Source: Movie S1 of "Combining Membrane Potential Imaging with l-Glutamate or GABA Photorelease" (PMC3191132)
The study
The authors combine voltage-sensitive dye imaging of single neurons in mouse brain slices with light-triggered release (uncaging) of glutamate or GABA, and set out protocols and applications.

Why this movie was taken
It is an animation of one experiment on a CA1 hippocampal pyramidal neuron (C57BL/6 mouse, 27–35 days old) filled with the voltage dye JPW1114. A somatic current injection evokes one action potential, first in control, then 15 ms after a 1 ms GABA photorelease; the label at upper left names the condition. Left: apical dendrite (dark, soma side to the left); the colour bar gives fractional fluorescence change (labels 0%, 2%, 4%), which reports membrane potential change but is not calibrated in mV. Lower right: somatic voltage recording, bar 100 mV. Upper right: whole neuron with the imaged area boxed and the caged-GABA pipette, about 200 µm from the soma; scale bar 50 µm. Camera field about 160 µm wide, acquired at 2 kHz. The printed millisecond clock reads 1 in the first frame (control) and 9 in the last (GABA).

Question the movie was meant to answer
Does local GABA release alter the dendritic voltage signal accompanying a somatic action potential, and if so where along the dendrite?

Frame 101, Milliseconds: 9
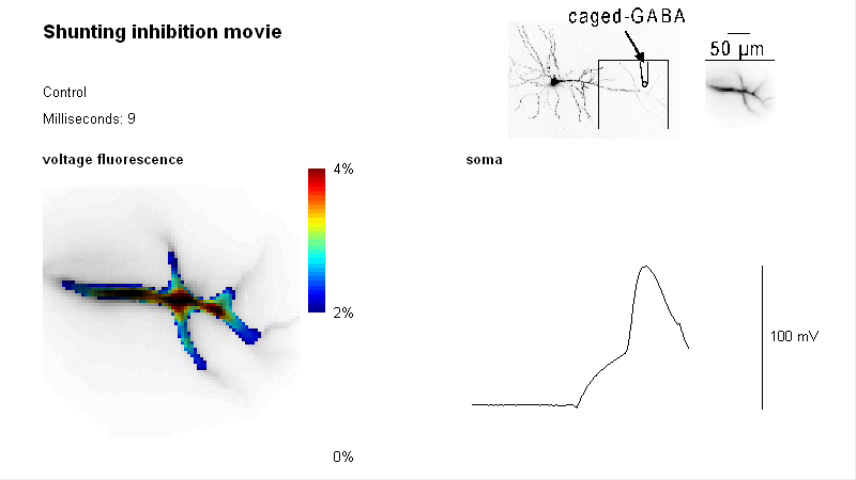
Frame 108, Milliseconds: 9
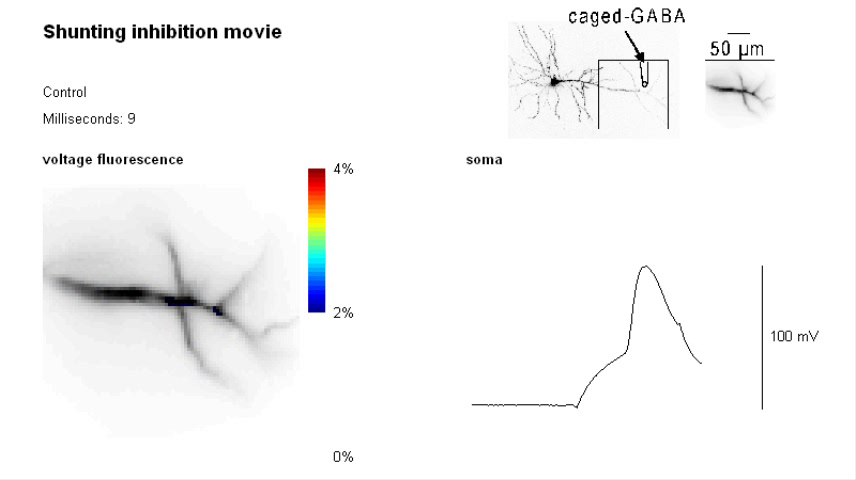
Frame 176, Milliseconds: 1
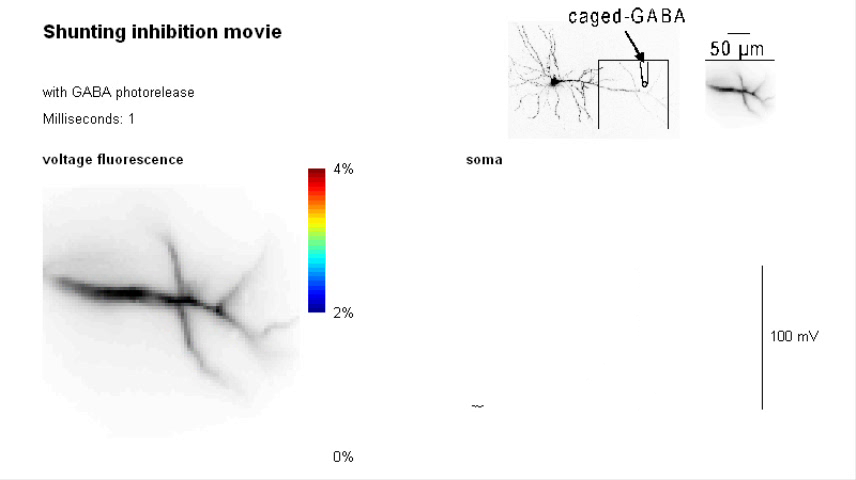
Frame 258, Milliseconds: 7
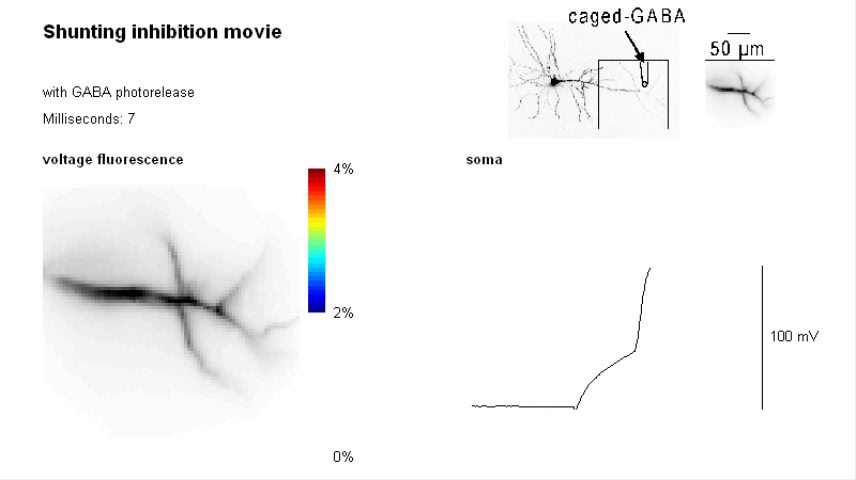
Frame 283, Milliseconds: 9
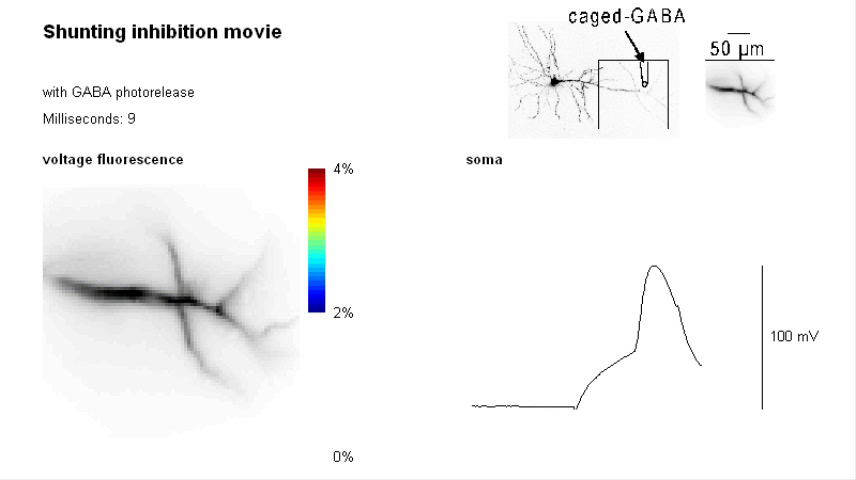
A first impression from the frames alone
With GABA, the backpropagating spike signal steps down before the junction and upstream of the pipette, while the soma fires a full spike. Seen: in control, the junction is near the 4% ceiling at frames 95 and 101 and the fork nears it at 101. In the GABA run, signal stays in the proximal trunk, and by frame 283 nothing is coded although the soma spiked about as high as in control. The frame with the GABA maximum, between 274 and 283, is known here only from my earlier notes. They put it near 3% in the trunk, dropping within about 10 µm. Established: a local chloride shunt drains axial current, and models allow an abrupt block. Inference: a step in the trunk, rather than a gradual fade centred on the pipette, could mark where sodium-current boosting fails. The neuron would keep its output while losing the spike's return signal to synapses beyond that point. The 2% cutoff can also turn a smooth gradient into an apparent edge.

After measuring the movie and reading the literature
GABA weakens the returning dendritic spike upstream
In the one trial shown, releasing GABA near the outer dendrite of a hippocampal neuron weakened the spike travelling back out along the trunk while the cell body still fired a full spike; the source paper already plots this loss in 4 of 4 cells, and the movie cannot tell a sharp step from a smooth fall.

What cannot be tested comes first: the movie holds one trial per condition in one cell, clipped at 4% above and 2% below, with no drug, dose or pipette-position test. It cannot say whether the spike's loss is a step or a slope, nor why it happens.

What is seen: a somatic spike runs back into the apical trunk, and with GABA the returning signal is weaker while the soma fires to the same height. The GABA run has one strong camera frame (276-282); frame 283 is the next sample, so its emptiness does not locate a failure. Decoded, the signal is near 2.8-3.0% in the proximal trunk, 2.6% at 58 µm, 2.2% at 67 µm and about 2.1% until 91 µm, at the junction. The ratio to control is about 0.75 proximally, 0.68 at 58 µm and 0.54 beyond 67 µm. So there is a steepening about where the reader put it, but a quarter of the signal is already lost far upstream and coding continues past it.

I compared models by rendering them with the movie's colours. Smooth falls fit with rms 0.114-0.119% and mild steps at 62 µm with 0.132-0.135%. The steps place the outer limit better; if the clipped control was really 20% higher, a step fits better than the paper's interpolated ratios (0.135 vs 0.242). A line fits better when clipped control pixels are dropped. I therefore cannot choose.

The source paper reports the biology. The spike shrinks progressively with distance with the soma spike unchanged, and Fig 6C plots this in 4 of 4 cells; Fig 6B shows a small spike still present beyond the junction. Its second region straddles the steep zone, so it does not decide either. GABA was released by whole-field light from a perfused plume; I infer that loss some 40 µm somaward of the tip can be ordinary shunting, with no failure of sodium boosting needed. That mechanism is untested, not refuted.

All-or-none gating of back-propagating spikes by inhibition is published in models, and GABA uncaging effects on spike-evoked dendritic calcium are published in CA1 and cortex. A small side result, one trial each: with GABA the soma charges slightly less and spikes about 0.35 ms later, as added conductance would predict, though trial variation is not excluded.

Verdict: the attenuation is real in this trial and already in the source; the local step is unresolved and its cause untested.

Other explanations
1. A real local step, from the GABA plume edge or from failing sodium-current boosting (about 18%; active failure alone about 7%). For: ratio falls about 0.14 in 10 µm; mild step simulations are not excluded; a model gives all-or-none gating. Against: signal continues at 2.1-2.2% from 67 to 91 µm and Fig 6B shows a reduced spike at ROI 4, so no complete block there; unclipped ratios favour a line. No TTX, dose or position test, so active failure is untested.

2. Optical contribution to the step (about 12%). For: the dark bright-dye segment ends at about 62 µm and the trunk axis shifts downward; off-axis rows fall in control too (3.9 to 2.7, row 76). Against: in the on-axis row 88 control rises (3.5 to 4.0, clipped) while GABA falls (2.8 to 2.1), so optics alone does not explain the difference.

3. Camera sampling phase (contributor only). The GABA maximum is sampled about 0.2 ms later after the soma peak than the control maximum (inferred). Control decays first proximally (3.9 to 2.5 at 26 µm), so this could lower the proximal ratio; it cannot make the distal loss.

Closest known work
Nearest: PMC3191132 (source, opened): the same trial; graded loss with distance, intact soma spike. Left as new: only an unresolved local steepening at about 57-67 µm.

PMC4803338 (opened, passages): compartmental models in which shunting inhibition on the apical trunk gates back-propagating spikes all-or-none, with somatic firing preserved. Same idea as the first reader's; the abruptness there is with inhibitory strength, in a model.

PMC3143187 (opened, passages): GABA uncaging in CA1; larger currents at trunk branch points, inhibition of spike-evoked calcium confined to <20 µm, thought not to prevent spike propagation. Differs: calcium, mostly oblique branches, GABA at or after the spike.

PMC6016672 (opened, passages): GABAergic inhibition of spike-evoked calcium in cortical layer 5 dendrites; notes prior reports ranging from single-spine effects to complete abolition of back-propagating spikes. Differs: calcium, cortex, no trunk voltage profile.

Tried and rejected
Went against my first reading: my first step simulation (0.74 to 0.40) was too severe a test; milder steps fit nearly as well as smooth falls, so I withdraw the claim that the edge is mostly display and changed the interpretation to 'cannot tell'. The smooth Fig 6C model put the edge at 79 µm instead of 91 with control as displayed; raising clipped control by 10% gives 87 µm but a worse median fit (0.149).

Limits of the measure: the dark trunk core cannot be decoded, so medians are weighted to trunk edges; rows were checked separately. A single row suggested 3.1 to 2.2% over 8 µm, but the trunk axis leaves that row there and control off-axis rows fall too. The grey base images of the two runs differ on average by 0.65 grey levels, at most 16, but whether they are independent images is unknown, so trial-to-trial drift is not excluded.

Absence of colour at 283 is not evidence of distal failure: it is the camera sample after the peak, and control is down to 5-6 px at frames 108-113 by the same count. A first simulation run failed on an indexing error.

